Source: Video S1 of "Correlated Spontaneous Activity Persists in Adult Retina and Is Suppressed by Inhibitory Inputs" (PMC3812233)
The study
The authors use patch-clamp recording and calcium imaging in wholemount mouse retina to ask whether the correlated spontaneous activity known from the developing retina can also occur in the adult, and how drugs acting on synaptic transmission affect it.

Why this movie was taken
It is the control (untreated) recording for the calcium imaging, to be compared with drug-treated recordings. It shows the ganglion cell layer of a wholemount retina from a wild-type C57BL/6J mouse at postnatal day 47 (P47), with no drug added. Cells are loaded by pressure injection with the calcium indicator Oregon Green 488 BAPTA-1 AM (green, brighter when intracellular calcium rises). Single view of raw, unmodified epifluorescence, described as real time; the methods give acquisition at 24 frames per second. The label and caption give 100x magnification. No clock or scale bar is seen in the frames supplied. A text label (age, condition, imaging mode, magnification) is overlaid at the start.

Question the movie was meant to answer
What, if anything, does the calcium signal do over time in individual cells and across the field in untreated adult retina?

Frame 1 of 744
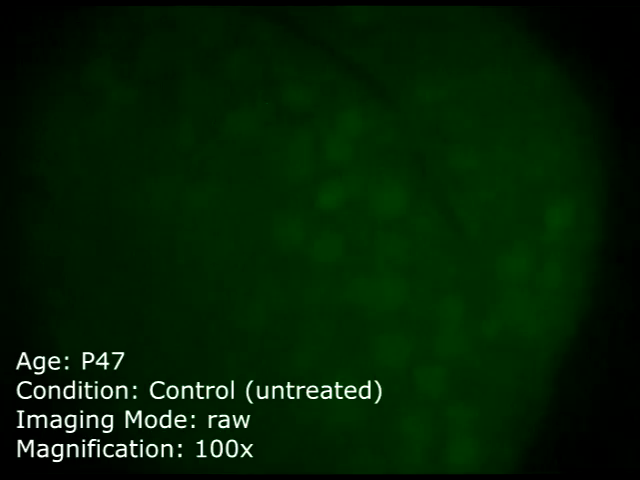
The ganglion cell layer of this adult retina holds the output neurons, the retinal ganglion cells, mixed with displaced amacrine cells, which in mammals make up about half of the layer's cells (PMC2519030). Bipolar cells excite both types with glutamate, while amacrine cells restrain the circuit with GABA and glycine. When these neurons depolarise and spike, calcium enters mainly through voltage-gated channels and Oregon Green BAPTA-1 brightens; it then dims over a slower time course as pumps and exchangers clear the calcium, so the dye follows bursts better than single spikes. In developing mouse retina, gap-junction-coupled bursts before birth give way to waves driven by acetylcholine and then, from about P10 to P14, by glutamate, which subside around eye opening (PMC4861735). At P47 the question is whether untreated cells stay independent and quiet, flicker singly, or still rise together.

For now the layer gives only a baseline: scattered round somata stand slightly above a diffuse haze, much of it probably out-of-focus dye, and no cell is strikingly bright. Differences between cells could reflect dye uptake, depth or resting calcium, so one frame cannot show who is active. The somata are clearer on one side, probably because loading or focus is uneven. The dark curved band crossing them is probably an unloaded blood vessel.

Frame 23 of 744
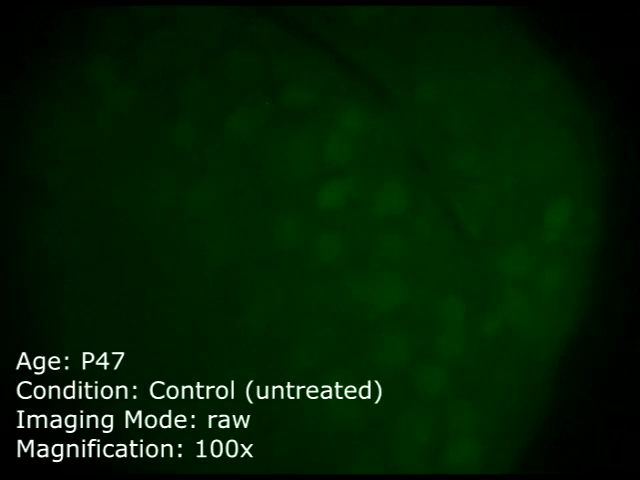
The ganglion cell layer stays at its calcium baseline over this interval, a little under one second at 24 frames per second. The same somata stay slightly above the haze, and none shows a rise that lasts beyond frame-to-frame flicker. No front of brightening passes from cell to cell either.

This argues against a strong burst in the clearly loaded cells during this second, because burst-driven calcium usually takes longer than that to clear from a soma and would leave a lingering glow. It does not make the cells electrically silent: adult mouse ganglion cells often fire spontaneously, and sparse or steady spiking could be lost in the out-of-focus haze or already be part of the resting level. Nor does it rule out waves, since developmental ones are typically separated by tens of seconds or more.

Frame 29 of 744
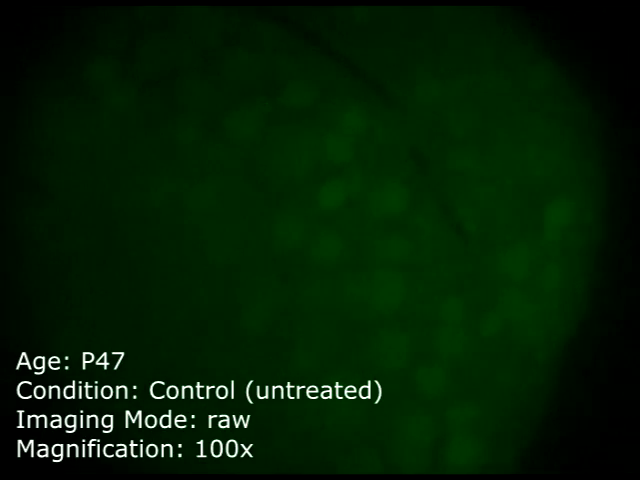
The ganglion cell layer remains at its calcium baseline over this further quarter second, although the whole field briefly darkens. Somata, haze and the probable vessel dim together by roughly 6 to 8 percent and mostly recover within about a tenth of a second. Calcium bound to this dye does not usually fall and return that fast, and not equally in cells and an unloaded vessel, so a flicker in illumination or compression is the likelier cause. Relative to their surroundings, the loaded somata hold their levels.

The interval is short, but it is a fair test for the start of a burst. In other neurons, Oregon Green BAPTA-1 brightens within tens to hundreds of milliseconds of a spike train, much faster than it dims, so a strong burst beginning here should have begun to lift its soma above its neighbours. None does, so no detectable burst starts in the clearly visible cells. Isolated spikes, or activity in the poorly loaded side of the field, could still go unseen.

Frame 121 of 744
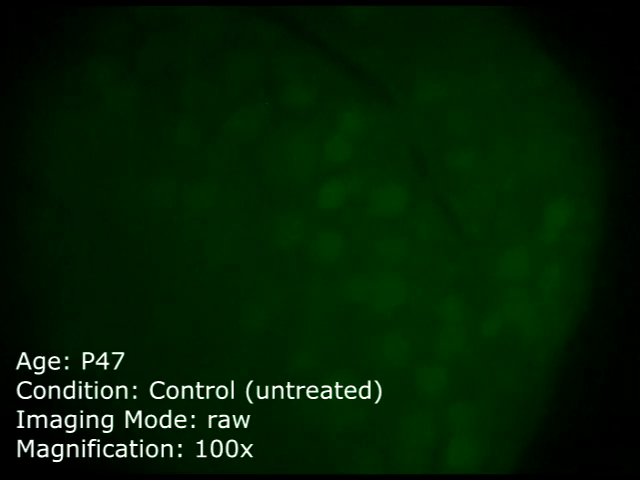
The ganglion cell layer stays at its calcium baseline for nearly four more seconds, the longest quiet stretch so far. The same somata stand out in much the same order of brightness. No single well-loaded cell climbs and then fades, and no group of neighbours rises together. The field as a whole is also steady, ending within about one percent of where it began, so the dye is neither bleaching noticeably nor reporting a shared drift in calcium.

This stretch is long enough for a burst-driven transient to rise and at least begin to decay, so the well-loaded neurons probably had no strong burst. That would fit an adult circuit in which inhibition from amacrine cells and rapid removal of glutamate keep excitation local, although this recording cannot test either mechanism. Low-rate or steady firing could still be hidden, and about five seconds in total remains short compared with the usual gap between developmental waves.

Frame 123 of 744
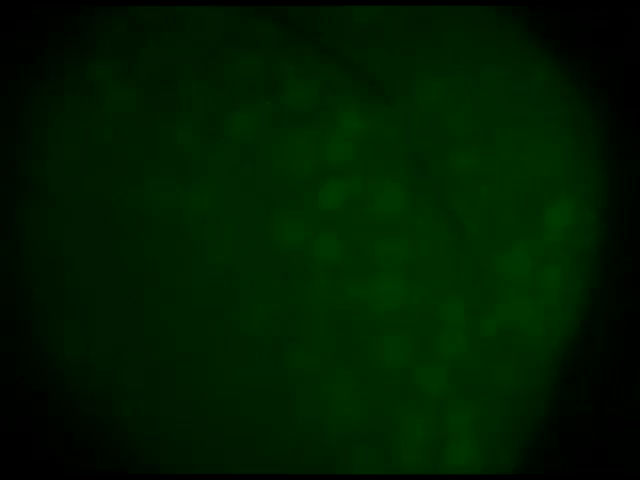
The ganglion cell layer shows no calcium event in these two frames, about 80 milliseconds. The same somata stand above the haze, and none brightens beyond the usual flicker. Most somata instead look slightly blurred into the haze while the field keeps the same overall brightness. The whole image was redrawn as the label disappeared, so coarser compression is a likelier cause than calcium leaving many scattered cells at once.

The interval could catch only the foot of a burst's rise, so it adds little to the five quiet seconds before it. It does expose the part of the layer the label had covered, where hardly any soma rises above the haze. Neurons are presumably present there too, since the layer is continuous, but with so little visible dye their silence cannot be judged. The evidence for quiet cells therefore still rests on the well-loaded side.

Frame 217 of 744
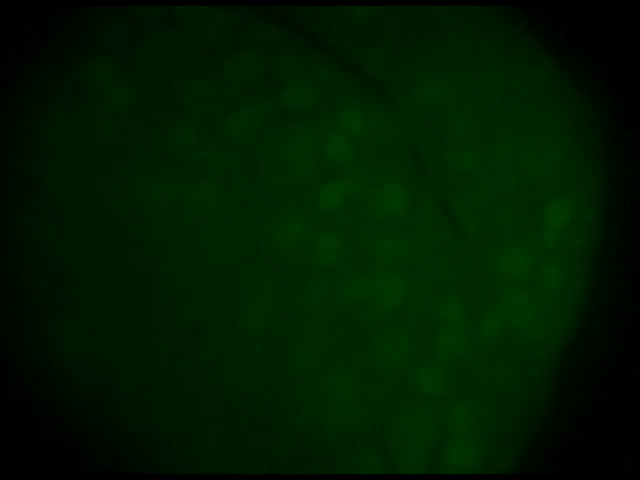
The ganglion cell layer stays at its calcium baseline for about four more seconds, making roughly nine in all. The brighter somata keep their places and nearly the same ranking. None rises and then decays, and no brightening passes from neighbour to neighbour. The whole field dims by about two to three percent, but somata, haze and the probable vessel share the loss and the somata stand out as clearly as before, so illumination, compression or bleaching is likelier than calcium falling in all of them.

The lack of spread is informative. In developing mouse retina, glutamate-driven waves travel at roughly 150 to 200 micrometres per second (PMC4861735). If these somata are 10 to 15 micrometres across, the visible field is probably only a few hundred micrometres wide, so such a wave would cross it within a few seconds and leave calcium raised behind it. The loaded cells therefore probably took part in no strong wave here, though rarer events, or weak firing below the dye's detection limit, remain possible.

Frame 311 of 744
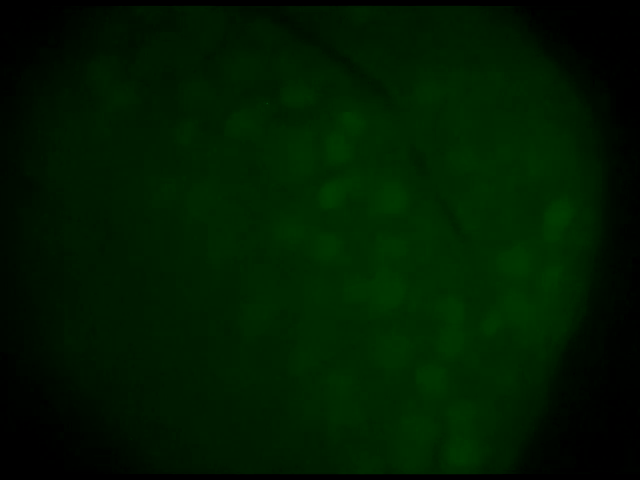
The ganglion cell layer stays at its calcium baseline for about four more seconds, bringing the quiet period to roughly thirteen. The whole field sinks by another few percent and comes back, with somata, haze and the probable vessel moving together, which suggests illumination or compression more than calcium. The well-loaded somata hold steady against that shared drift: none climbs and then decays, and neighbours show no ordered sequence of brightening.

A steady soma signal means that calcium entry and removal are roughly balanced, not that entry has stopped. Oregon Green BAPTA-1 binds calcium tightly, with a dissociation constant near 170 nanomolar (PMC4285738), so it is already partly bound at typical resting levels. It should still brighten when a quiet neuron bursts, but a tonically firing cell with raised calcium would have less room to brighten further. The layer is therefore best described as lacking visible bursts or shared transients, with steady firing still possible. Thirteen seconds still falls short of the roughly one minute between many developmental waves (PMC4861735), so rare events cannot yet be excluded.

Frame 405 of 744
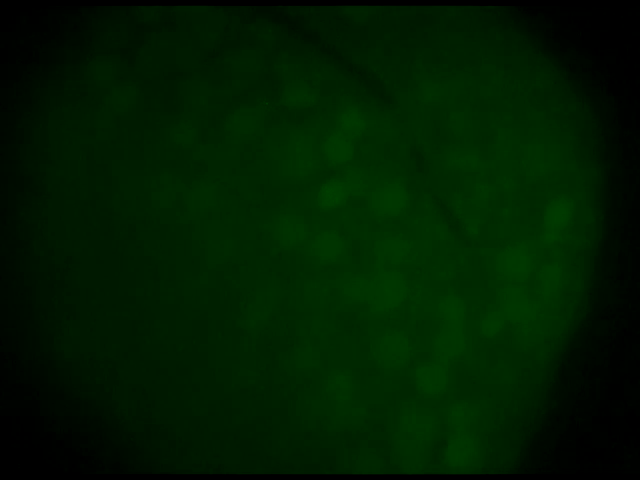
The ganglion cell layer stays at its calcium baseline for about four more seconds, nearly seventeen in all. Early in the interval the whole field brightens by about four percent within about a second. It does so at the same moment everywhere and in the probable vessel as well as the somata, then stays level with no decay. That is unlike a wave or burst and probably reflects illumination or compression, though a faint diffuse rise in the neuropil cannot be fully excluded. No soma pulls away from its neighbours; a few beside the probable vessel only look slightly crisper.

This quiet is not darkness. The light exciting Oregon Green BAPTA-1 also stimulates the retina, and strong, sustained blue light probably saturates rods and adapts cones. Light-onset responses in ganglion cells may therefore have ended before the movie began, leaving only firing sustained by the light or generated within the circuit. Ganglion cells containing melanopsin, for example, can fire steadily in blue light, which would raise a soma's baseline without producing a transient. The visible cells thus show no shared bursting under these conditions, but their activity in darkness remains unknown.

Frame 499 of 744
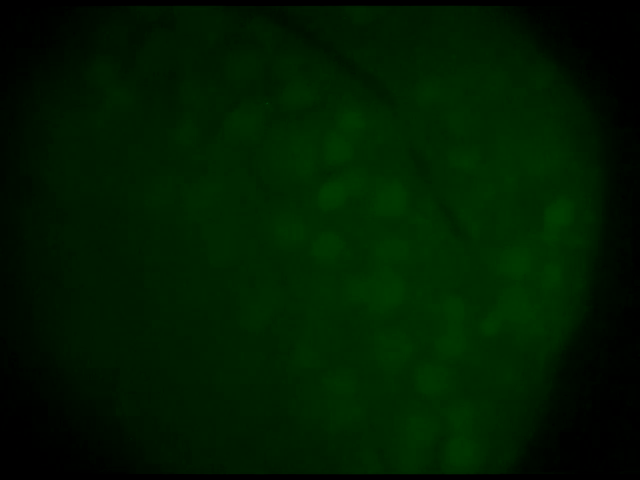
The ganglion cell layer stays at its calcium baseline for about four more seconds, nearly twenty-one in all. The same somata stand out in nearly the same order, and none climbs and then decays. The small spot beside the probable vessel fades and reappears without a sustained rise, which supports reading its earlier crispness as focus or compression rather than calcium entry.

The steady baseline also bears on the cells' health. Neurons losing control of calcium, through excitotoxic injury or spreading depolarisation, would usually show a large, lasting rise, and ruptured cells would lose dye. The well-loaded somata do neither, so their quiet is probably not acute damage, although only a response to stimulation would prove they can still fire. Glial calcium waves, which can be evoked in adult retina and travel more slowly than neuronal waves, are not visible either, though how well glia took up the dye is unknown.

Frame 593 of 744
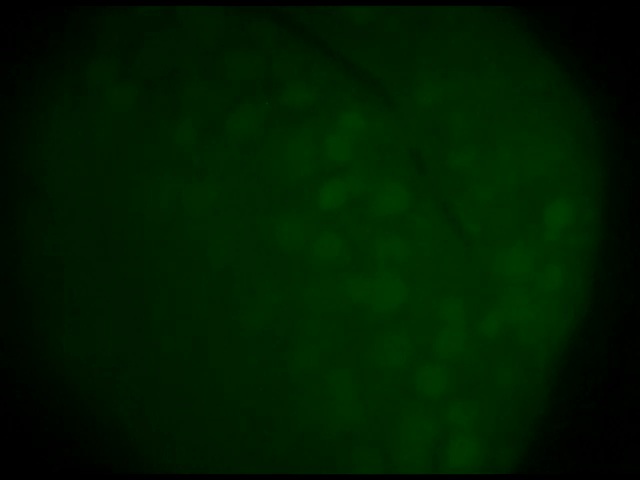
The ganglion cell layer stays at its calcium baseline for about four more seconds, nearly twenty-five in all. The well-loaded somata keep almost the same order of brightness, and the slight differences in crispness, including in the small spot beside the probable vessel, come and go without a rise and decay. Neighbouring cells still show no shared transient.

The absence of shared calcium rises does not mean the cells are uncorrelated. In other recordings from adult mammalian retina, neighbouring ganglion cells often fire within milliseconds of each other, through gap junctions or shared synaptic input. Single coincident spikes like these would add little calcium to a soma, and neither the slow dye nor sampling every 40 milliseconds or so could resolve their timing. What this movie argues against is wave-like correlation, in which many neighbours burst together for long enough to load their somata with calcium. Finer synchrony would need electrical recording, such as the study's patch clamp.

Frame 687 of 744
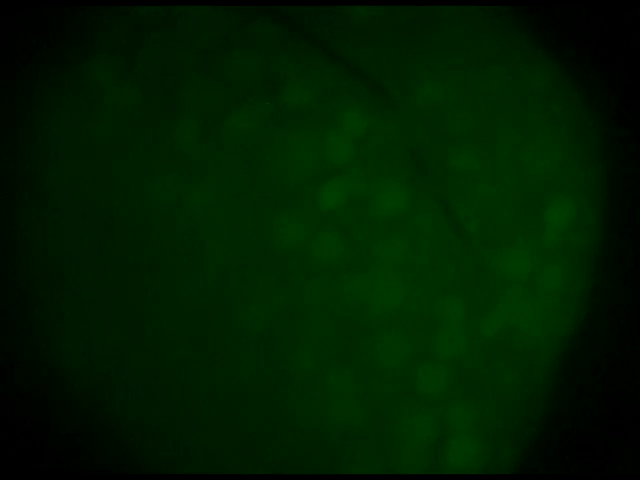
The ganglion cell layer stays at its calcium baseline for about four more seconds, nearly twenty-nine in all. The well-loaded somata keep nearly the same brightness relative to their neighbours, and the slight shifts in a few cells beside the probable vessel reverse without a rise and decay.

Some of the displaced amacrine cells here are probably starburst cells, the drivers of cholinergic waves early in life. In developing rabbit retina, starburst cells depolarise spontaneously and excite each other through acetylcholine, but both properties fade with maturation while inhibition between them through GABA persists. A similar change in mouse could help explain why no shared rise appears, though the dye cannot identify these cells. Adult starburst dendrites also handle calcium in separate local compartments, so activity confined there might never reach the somata. The quiet seen here is therefore somatic, and the fine processes remain untested.

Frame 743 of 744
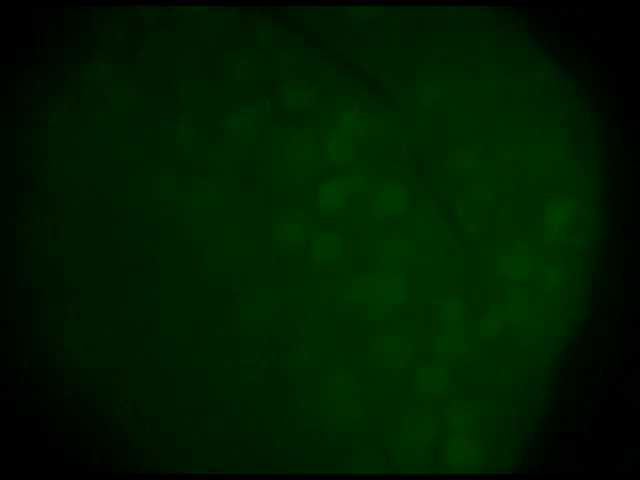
The ganglion cell layer ends the recording at its calcium baseline, after about two more seconds and thirty-one in all. A few somata beside the probable vessel fade slightly into the haze, while others stay distinct. The field as a whole dims by about one percent and ends close to where it began half a minute earlier, so little dye has bleached. No cell rises and decays, and no brightening spreads between neighbours, so the slight fading is more likely compression or focus than a calcium event.

Across the movie, the well-loaded cells of this untreated adult retina show no visible burst or wave. The quiet could mean that the wave-generating circuit has been dismantled, or that it survives but is held in check. The second is plausible because adult bipolar cells still release glutamate onto this layer and gap junctions still couple many neurons, while GABA and glycine limit excitation. Only the drug-treated recordings can separate these: shared transients after inhibition is blocked would point to restraint. One half-minute control cannot exclude rare waves.

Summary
The adult ganglion cell layer contains ganglion cells and displaced amacrine cells, excited by glutamate from bipolar cells and restrained by amacrine GABA and glycine. Bursting opens voltage-gated calcium channels, so Oregon Green BAPTA-1 should brighten quickly and dim more slowly as calcium is cleared. Through about 31 seconds at P47, no such event appears. Followed at about 12 samples per second, the well-loaded somata keep nearly the same order of brightness, and once the label is gone none moves more than about 3 percent against its surroundings. No brightening spreads between neighbours.

The whole field does drift: it dips by about 7 percent for a tenth of a second or so near frame 25, sinks by about 5 percent toward frame 247 and returns between frames 305 and 331. Somata, haze and the probable vessel share these changes, all at once, and they reverse, so they probably come from illumination or compression rather than bleaching or calcium, although a faint neuropil contribution to the slow drift cannot be excluded. A steady signal means calcium entry and removal are balanced, not that firing has stopped.

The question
In this untreated retina, calcium stays near baseline in individual well-loaded cells, and no shared rise or wave crosses the field. The quiet is not blindness of the dye. In the paper's second movie, of the same preparation with inhibition blocked, the whole field rises by 20 to 70 percent again and again, about every 4 to 14 seconds at 24 frames per second, and half of a large rise takes about 2 seconds to fade. Cells on the side that looks poorly loaded here join in. Such an event could not have been missed in this control, even on its dim side. That contrast supports a circuit that survives in the adult and is held in check by inhibition, although the control alone cannot show it.

The limits are these. A brief rise of about 5 percent in one well-loaded soma would usually have been found, but one of 3 percent or less would often be lost. Weak or tonic firing, small events in poorly loaded cells and waves rarer than one per half-minute remain possible.

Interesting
First, neighbouring somata keep different brightness throughout (frames 1 to 743). Some may hold higher resting calcium, perhaps through tonic firing, but unequal dye uptake or depth is likelier. I am confident of the differences, not their cause. Calcium calibration or lifetime imaging, followed by RBPMS and ChAT staining, could separate resting calcium from loading and cell type.

Second, a faint curved extension runs from one bright soma toward its neighbour (frames 121, 311 and 743). It could be a loaded proximal process, or just a deeper soma overlapping it. My confidence is low. A confocal stack or single-cell dye filling would tell, and tracer passage between the cells would test for gap-junction coupling.

Third, calcium shows no transients under exciting light that also stimulates photoreceptors. Light adaptation might be suppressing spontaneous events or sustaining tonic firing; this is a guess. Waves under blocked inhibition, presumably imaged with similar light, suggest that light alone does not silence the circuit. Two-photon imaging with infrared light, or patch recording in darkness and then blue light, would test it.

